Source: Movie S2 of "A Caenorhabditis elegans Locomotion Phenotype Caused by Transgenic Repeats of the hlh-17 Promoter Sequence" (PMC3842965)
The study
The authors examine how Caenorhabditis elegans carrying transgenic arrays with the hlh-17 promoter crawl. This promoter is used to drive fluorescent proteins in the four cephalic sensilla sheath (CEPsh) glial cells of the head. They compare several transgenic lines with non-transgenic N2 worms in touch tests.

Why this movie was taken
It shows a single trial of the touch test on one adult of strain VPR156, which carries an integrated Phlh-17::monomericDsRed array (red fluorescent protein in CEPsh glia). The movie opens with a title card. The worm is on an agar growth plate at 20°C, filmed in transmitted light through a macro zoom microscope, so no fluorescence is shown. The long thin tool is an eyebrow hair attached to a toothpick. In a trial, the posterior quarter of the body is touched once to test forward crawling, then the anterior quarter is touched, repeatedly if needed, to test backward crawling. Single view; scale bar 500 µm according to the caption; frame interval and real time are not stated. A companion movie shows an N2 worm.

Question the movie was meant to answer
How does a VPR156 adult move when touched on the posterior and on the anterior of its body?

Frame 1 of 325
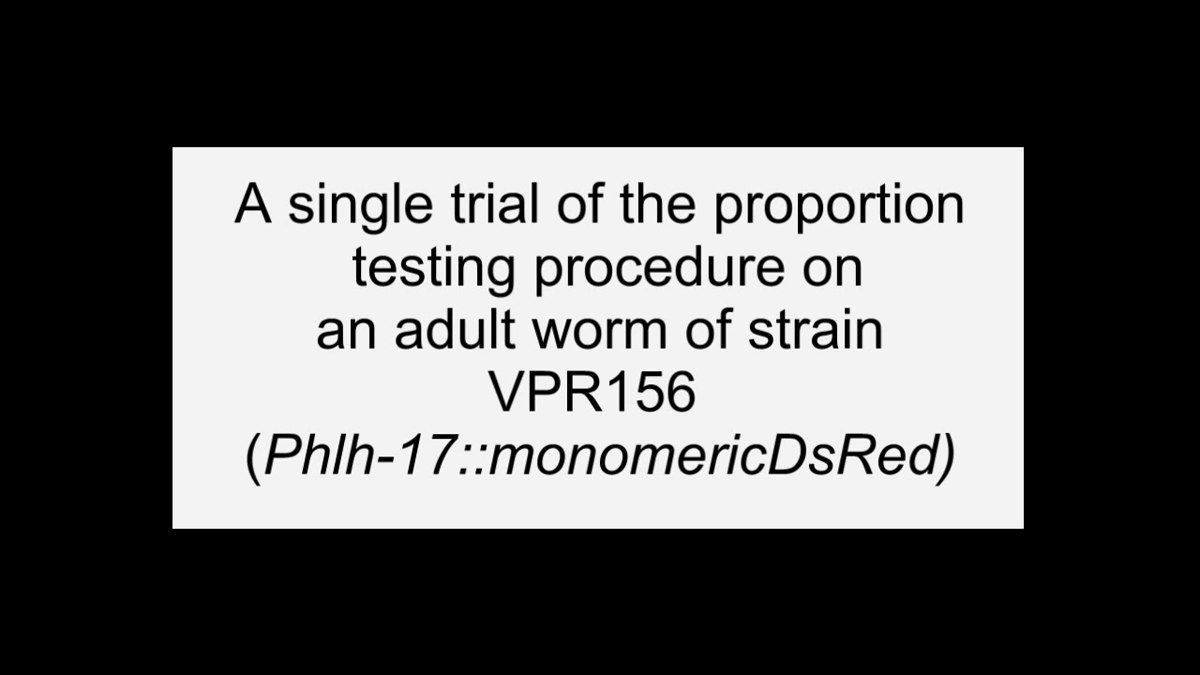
The system is the touch-escape circuit of an adult *C. elegans*, a worm that crawls on its side by passing dorsoventral bends along its body wall muscles. From other work, gentle touch opens MEC-4/MEC-10 channels in the touch receptor neurons. Touch near the tail excites the PLM cells, which favour forward crawling through the PVC and AVB interneurons and the B-type motor neurons, sending bends from head to tail. Touch near the head excites ALM and AVM, which engage AVD and AVA and then the A-type motor neurons, so the bends run from tail to head and the worm backs up.

VPR156 carries an integrated array in which the hlh-17 promoter drives DsRed in the four CEPsh glia. These cells ensheath the dendritic endings of the CEP neurons and wrap the nerve ring, where much of this circuit connects. The trial asks whether each direction of crawling can be evoked and sustained. A defect could come from the glia, from extra promoter copies, from the reporter or from the insertion site, and one worm cannot separate these.

The worm's state is still unknown, because this frame is only a title card naming the strain and the trial; no animal or touch is visible yet.

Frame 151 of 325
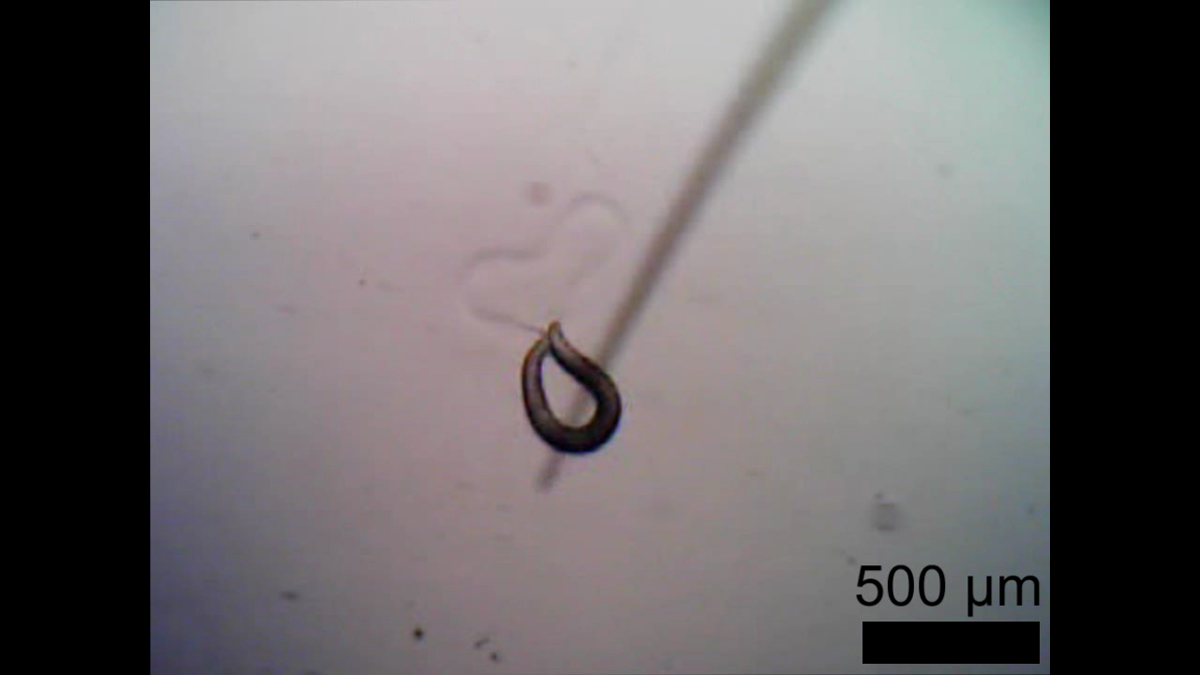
The worm's body wall muscles hold nearly the whole animal in one deep bend, so its two ends almost meet instead of several alternating bends sharing the body. Muscle on the inner side must be shorter than on the outer side. Normally, motor neurons excite one side while GABAergic D-type neurons relax the other, and a bend moves on as its neighbours follow.

The worm has evidently crawled before this: a winding groove in the agar leads to where its ends meet, so its motor circuit can produce alternating bends, though the groove alone does not give their direction.

This loop could be an omega turn, which in other work often follows a reversal and uses head and neck motor neurons such as SMD and RIV. It could also be a coil from poorly coordinated reversal, or a passing response to handling. The hair crosses the loop, but one view cannot confirm contact. Head and tail are uncertain, so neither touch direction nor a defect can be assigned.

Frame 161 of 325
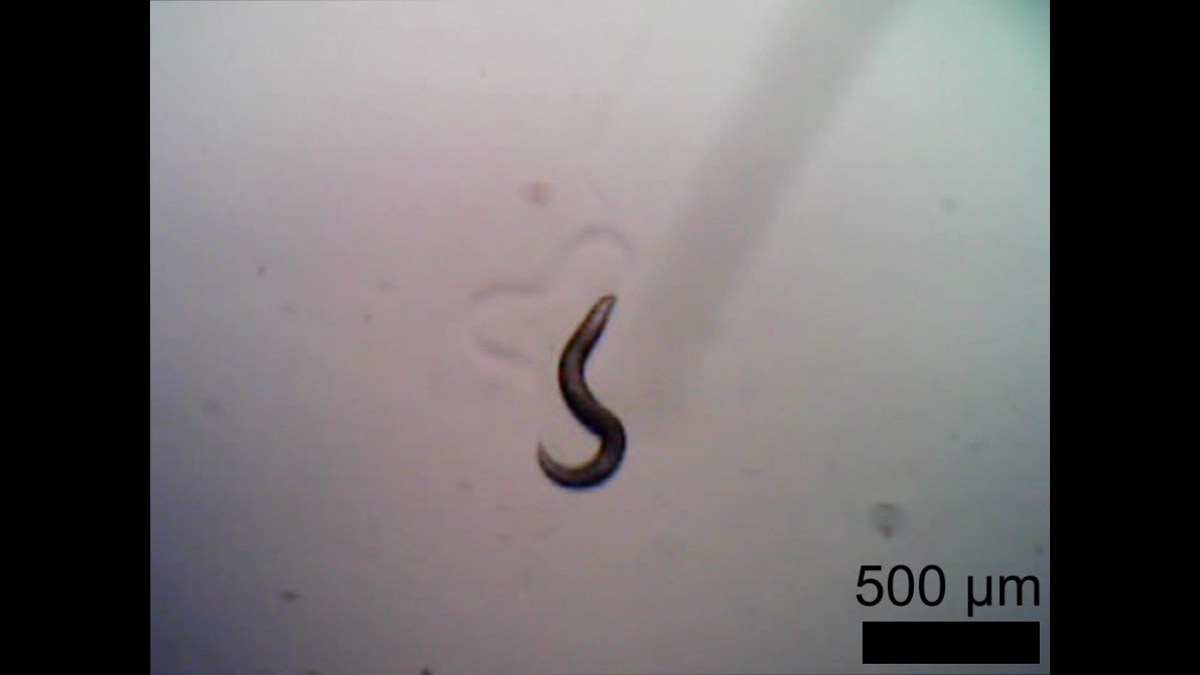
The worm is now crawling forward out of its loop. Its blunter, paler end leads and is probably the head, while the finely tapered tail follows the curve; this resolves the earlier uncertainty. The head advances about 0.2 mm past the tail and makes an opposite bend behind itself. Once the plate's late shift is allowed for, the deep bend stays nearly fixed in the agar while the body slides through it. That means the bend is passing backward along the worm, as expected if B-type motor neurons recruit successive muscles and D-type neurons relax the opposite side.

The loop was therefore not a locked posture, and forward propagation works in this worm. How the loop arose stays open: an omega turn and a coil left by an earlier reversal would both be undone head first in this way. The hair crosses the middle and posterior body, then lifts away, and a PLM-driven escape is plausible. However, the head was already advancing before the hair came into sharpest focus, so the touch may have coincided with, or only reinforced, ongoing crawling. Backward crawling remains untested here.

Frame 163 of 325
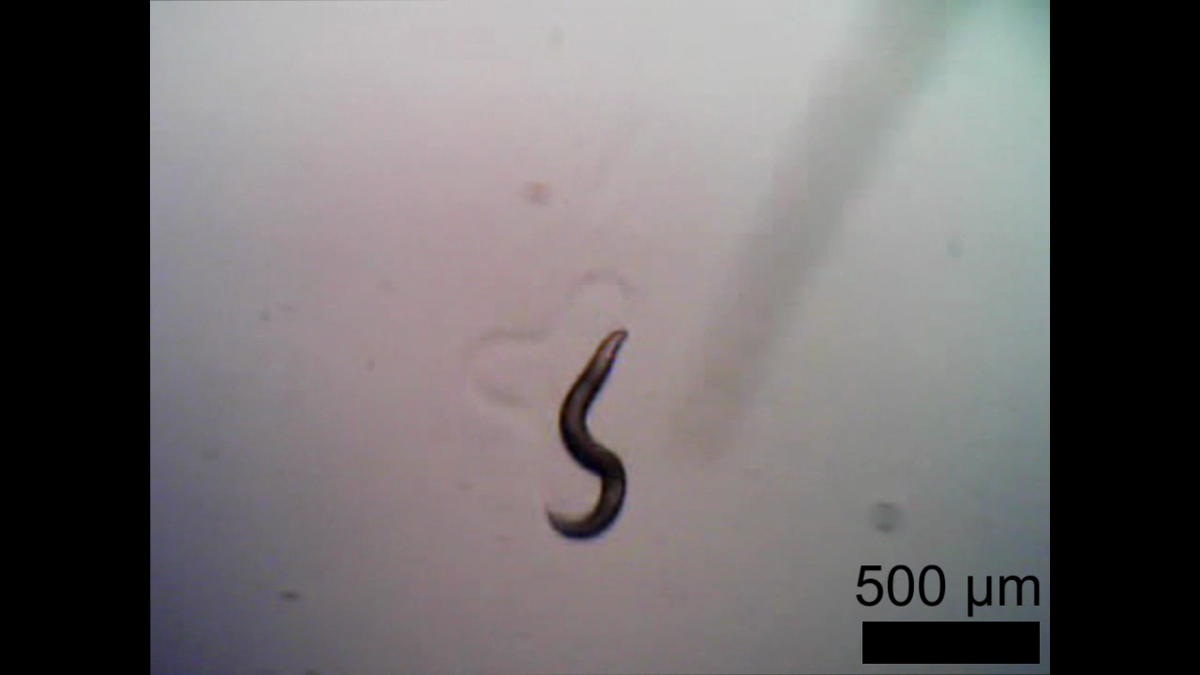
The worm keeps crawling forward with the hair off its body, so the motor circuit is sustaining propagation beyond any contact. Most of its apparent displacement is plate movement, because the agar grooves shift with it. Relative to those grooves, the head gains only about 40 µm, while the neck and mid-body bends stay almost fixed and the tail draws farther around its curve. The body is sliding through its own bends with little slip, so each bend is passing toward the tail.

This supports the earlier reading of forward propagation, probably with B-type motor neurons recruiting successive muscles as stretch from the bend ahead helps activate the next segment, a coupling known from other work. The head makes no new deep bend yet, and the advance is too short to judge speed. The defocused hair lies beside the worm without apparent contact, so this step cannot be credited to a new touch, and backward crawling remains untested here.

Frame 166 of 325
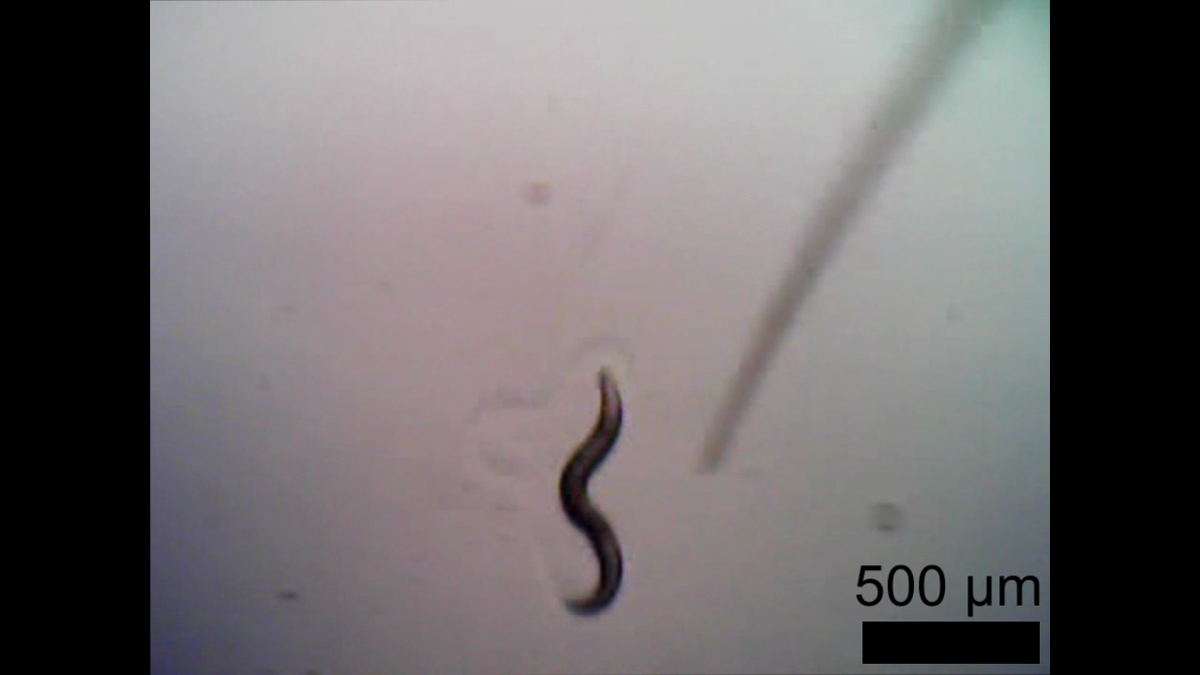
The worm keeps crawling forward and has now started a new bend at its front. The head swings to the opposite side from before, so the body carries three alternating bends instead of the mostly two-bend shape left by the deep turn. This fills in the new head bend missing earlier. In other work, head motor neurons such as SMD, SMB and RME shape such swings, and the B-type neurons pass them backward.

Measured against the agar grooves, the head gains roughly 0.1 mm, while the older neck and posterior bends stay almost in place and the tail is drawn around its curve, leaving a faint track. Dorsal and ventral muscles are thus alternating along the body with little slip, which argues further against a persistent coil.

The hair is coming into focus near the agar surface, but about 0.3 mm to the worm's side. No touch is visible, so this new bend belongs to ongoing crawling, and reversal remains untested here.

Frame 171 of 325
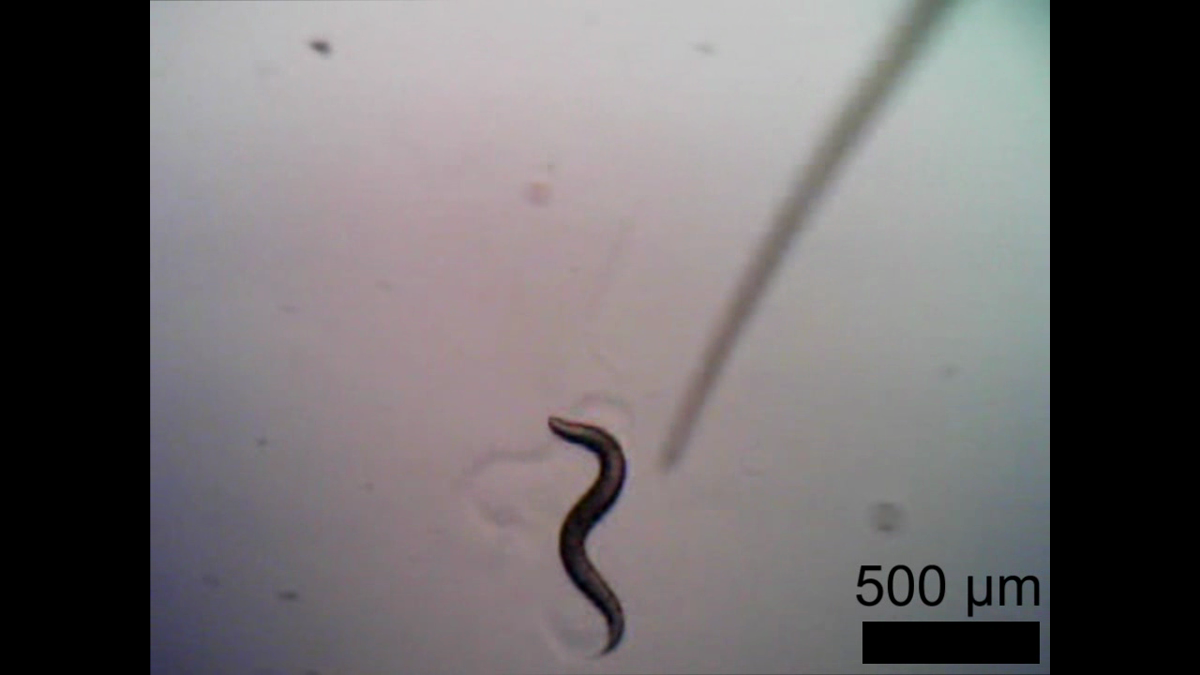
The worm continues forward crawling, and its head swing has now matured into a full bend that is being handed down the neck. Measured against the grooves, the head travels about 0.15 mm, first curling to one side, then straightening and tipping slightly the other way. That is probably the start of the next half-cycle, with head motor neurons alternating dorsal and ventral muscle drive.

The neck and mid-body bends stay almost fixed in the agar while the body slides through them, and the tail has nearly left its last curve, with a faint track behind it. Each bend therefore keeps moving tailward relative to the body, with little slip. In this worm, head oscillation and B-type propagation appear well coordinated.

The hair comes to about 0.14 mm from the anterior body but makes no visible contact, and the worm neither pauses nor backs up. Without a touch, that says nothing yet about the ALM/AVM reversal pathway.

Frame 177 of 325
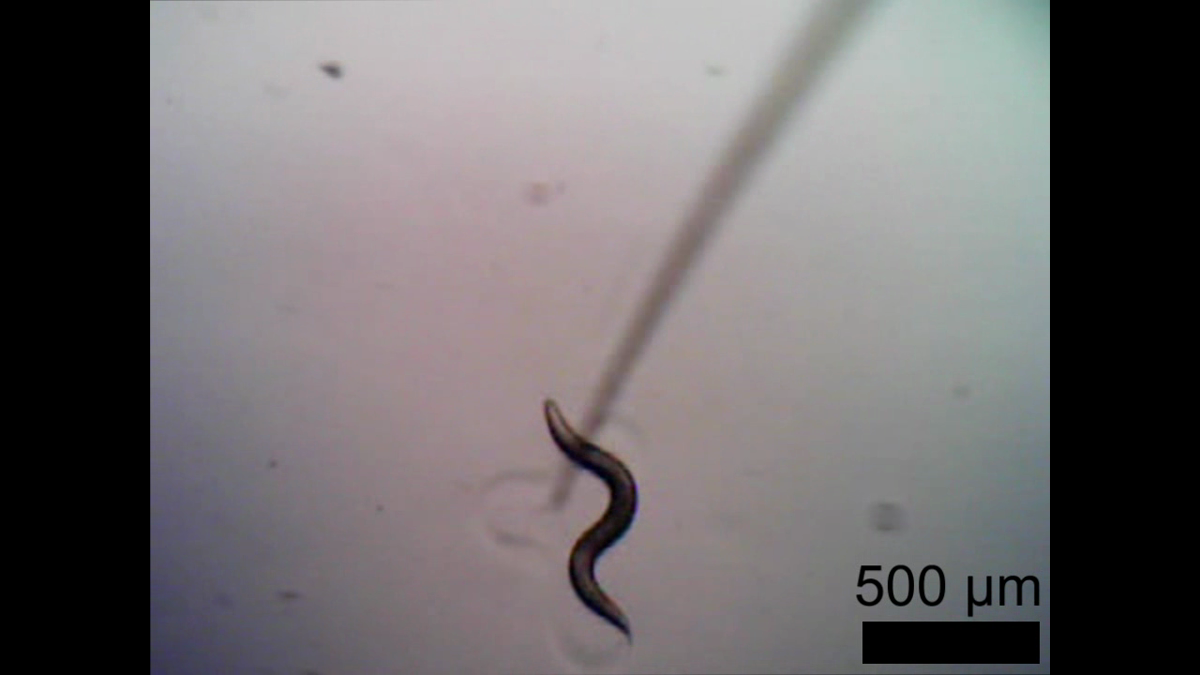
The worm is still crawling forward, although its anterior body now seems to be receiving the stimulus meant to reverse it. Measured against the agar marks, the head gains about 0.12 mm and swings to the other side, so the half-cycle suspected earlier is now a real neck bend. The tail slides out of its last curve, so dorsoventral alternation and tailward propagation remain coordinated.

The hair first comes up against the outer side of the anterior bend, possibly brushing it, and lifts out of focus without any reversal. It then returns nearer focus across the neck, within reach of the ALM and AVM processes, but the top view cannot prove contact or force.

If the first approach did touch, it was probably too weak or brief for AVD and AVA to override the active forward circuit. The second has only just begun, so a missing reversal cannot yet be called a defect.

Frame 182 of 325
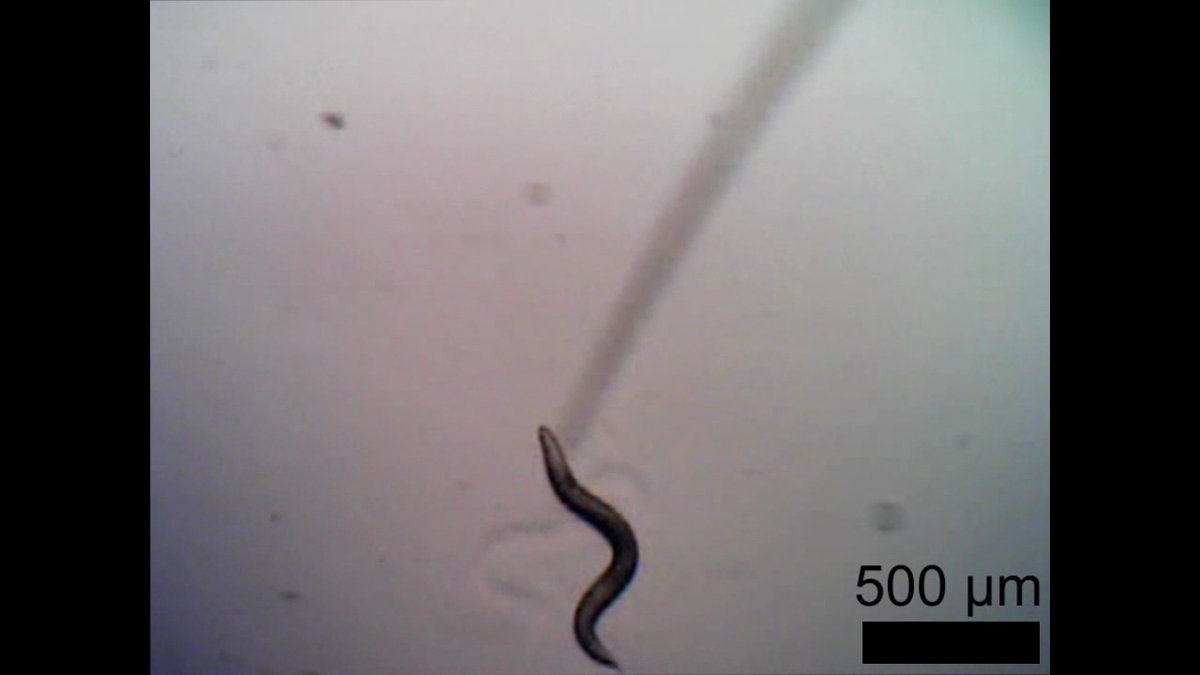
The worm keeps crawling forward, with no reversal yet despite repeated approaches to its anterior. Measured against the agar marks, the head advances about 80 µm and the tail about 65 µm, while the mid-body and posterior bends stay almost fixed, so the bends still pass tailward along the body with little slip. The head extends along its existing direction, then tips back slightly toward the hair side, probably the start of the next half-cycle rather than avoidance, since it does not pull away.

The hair withdraws from the neck, returns beside the head and neck, lifts away, then approaches again. Its blurred tip beside a sharp worm suggests that it is mostly above the agar, so ALM and AVM may have received little or no force. The advance shows no clear pause after any of these approaches, so AVA has evidently not taken over from the forward circuit. Without proven contact, this is not evidence of touch insensitivity or a backing defect.

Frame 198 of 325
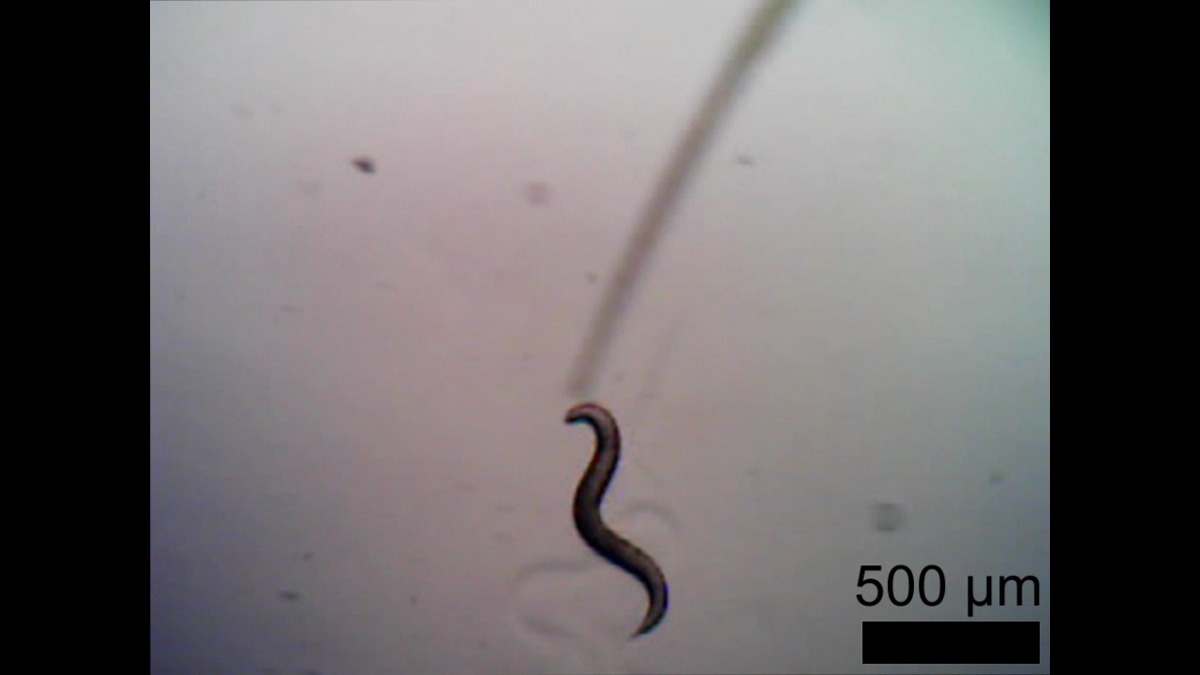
The worm keeps crawling forward and completes the half-cycle suspected earlier: its head swings toward the hair side, straightens, then curls sharply the opposite way. Against the agar marks, the head gains roughly 0.15-0.2 mm and the tail about 0.2 mm, while the former mid-body bend stays nearly fixed and now lies in the posterior body. The forward circuit is therefore still passing alternating bends tailward with little slip.

The last curl begins with the hair tip in focus about 0.1 mm ahead of the nose, and deepens as the tip returns, blurred, almost over the head. It is probably the next head half-cycle. An evasive head bend is possible, because in other work nose touch acts through OLQ and IL1 on head withdrawal and through ASH and FLP on reversal, rather than mainly through ALM and AVM. No contact is clear and the body has not backed up, so the anterior touch response remains unresolved.

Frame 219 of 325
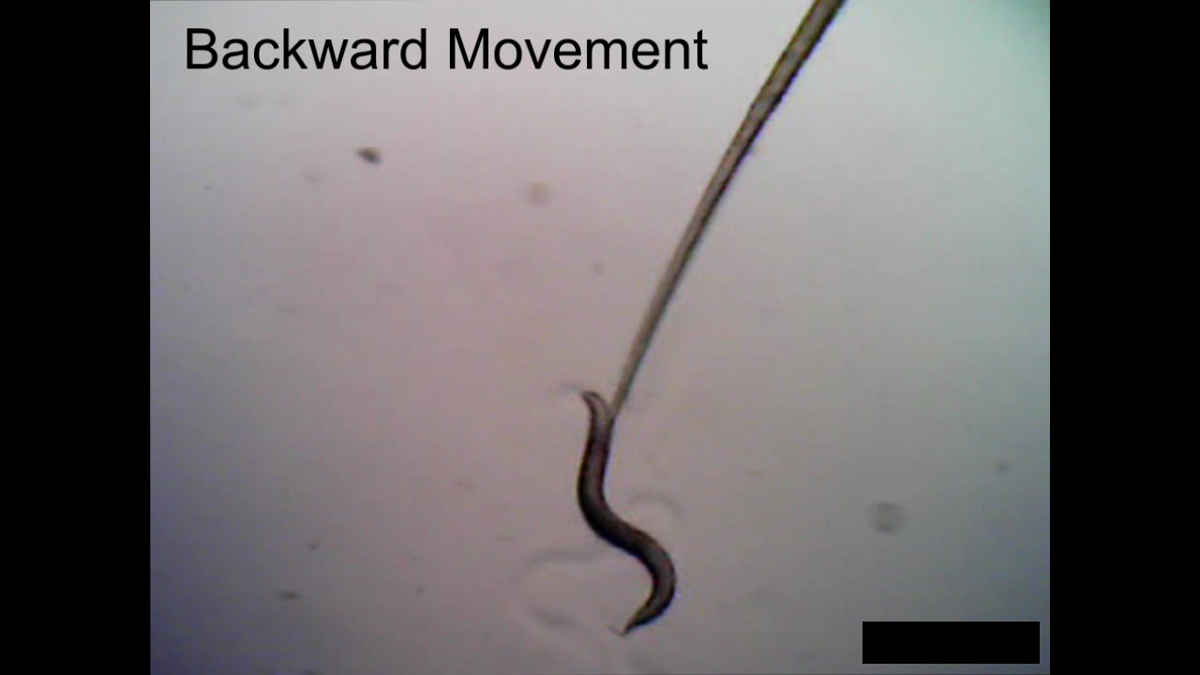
The worm now reverses, the first clear backing in this trial. The head curl from the last note first extends into about 0.15 mm of further forward crawling, so it was an ordinary half-cycle rather than withdrawal. During this advance the hair comes sharply into focus across the neck twice (frames 202 and 205), roughly 0.15 mm behind the nose, and contact is now likely. The authors' "Backward Movement" caption appears at frame 207, and from about 208 the worm backs up while the hair is lifted away, so it is crawling actively rather than being pushed.

Nose and tail both retreat about 0.2 mm, the nose leaving a faint empty groove and the tail re-entering its old curve. The bends stay nearly fixed in the agar, so they travel tail to head along the body: the bend that lay behind mid-body now lies in front of it. This is as expected when AVD and AVA drive A-type motor neurons after ALM/AVM input; FLP may contribute.

This animal's anterior response is therefore present. The tail's retreat slows after its first burst, even as the hair returns sharply to the neck, so whether backing can be sustained remains open.

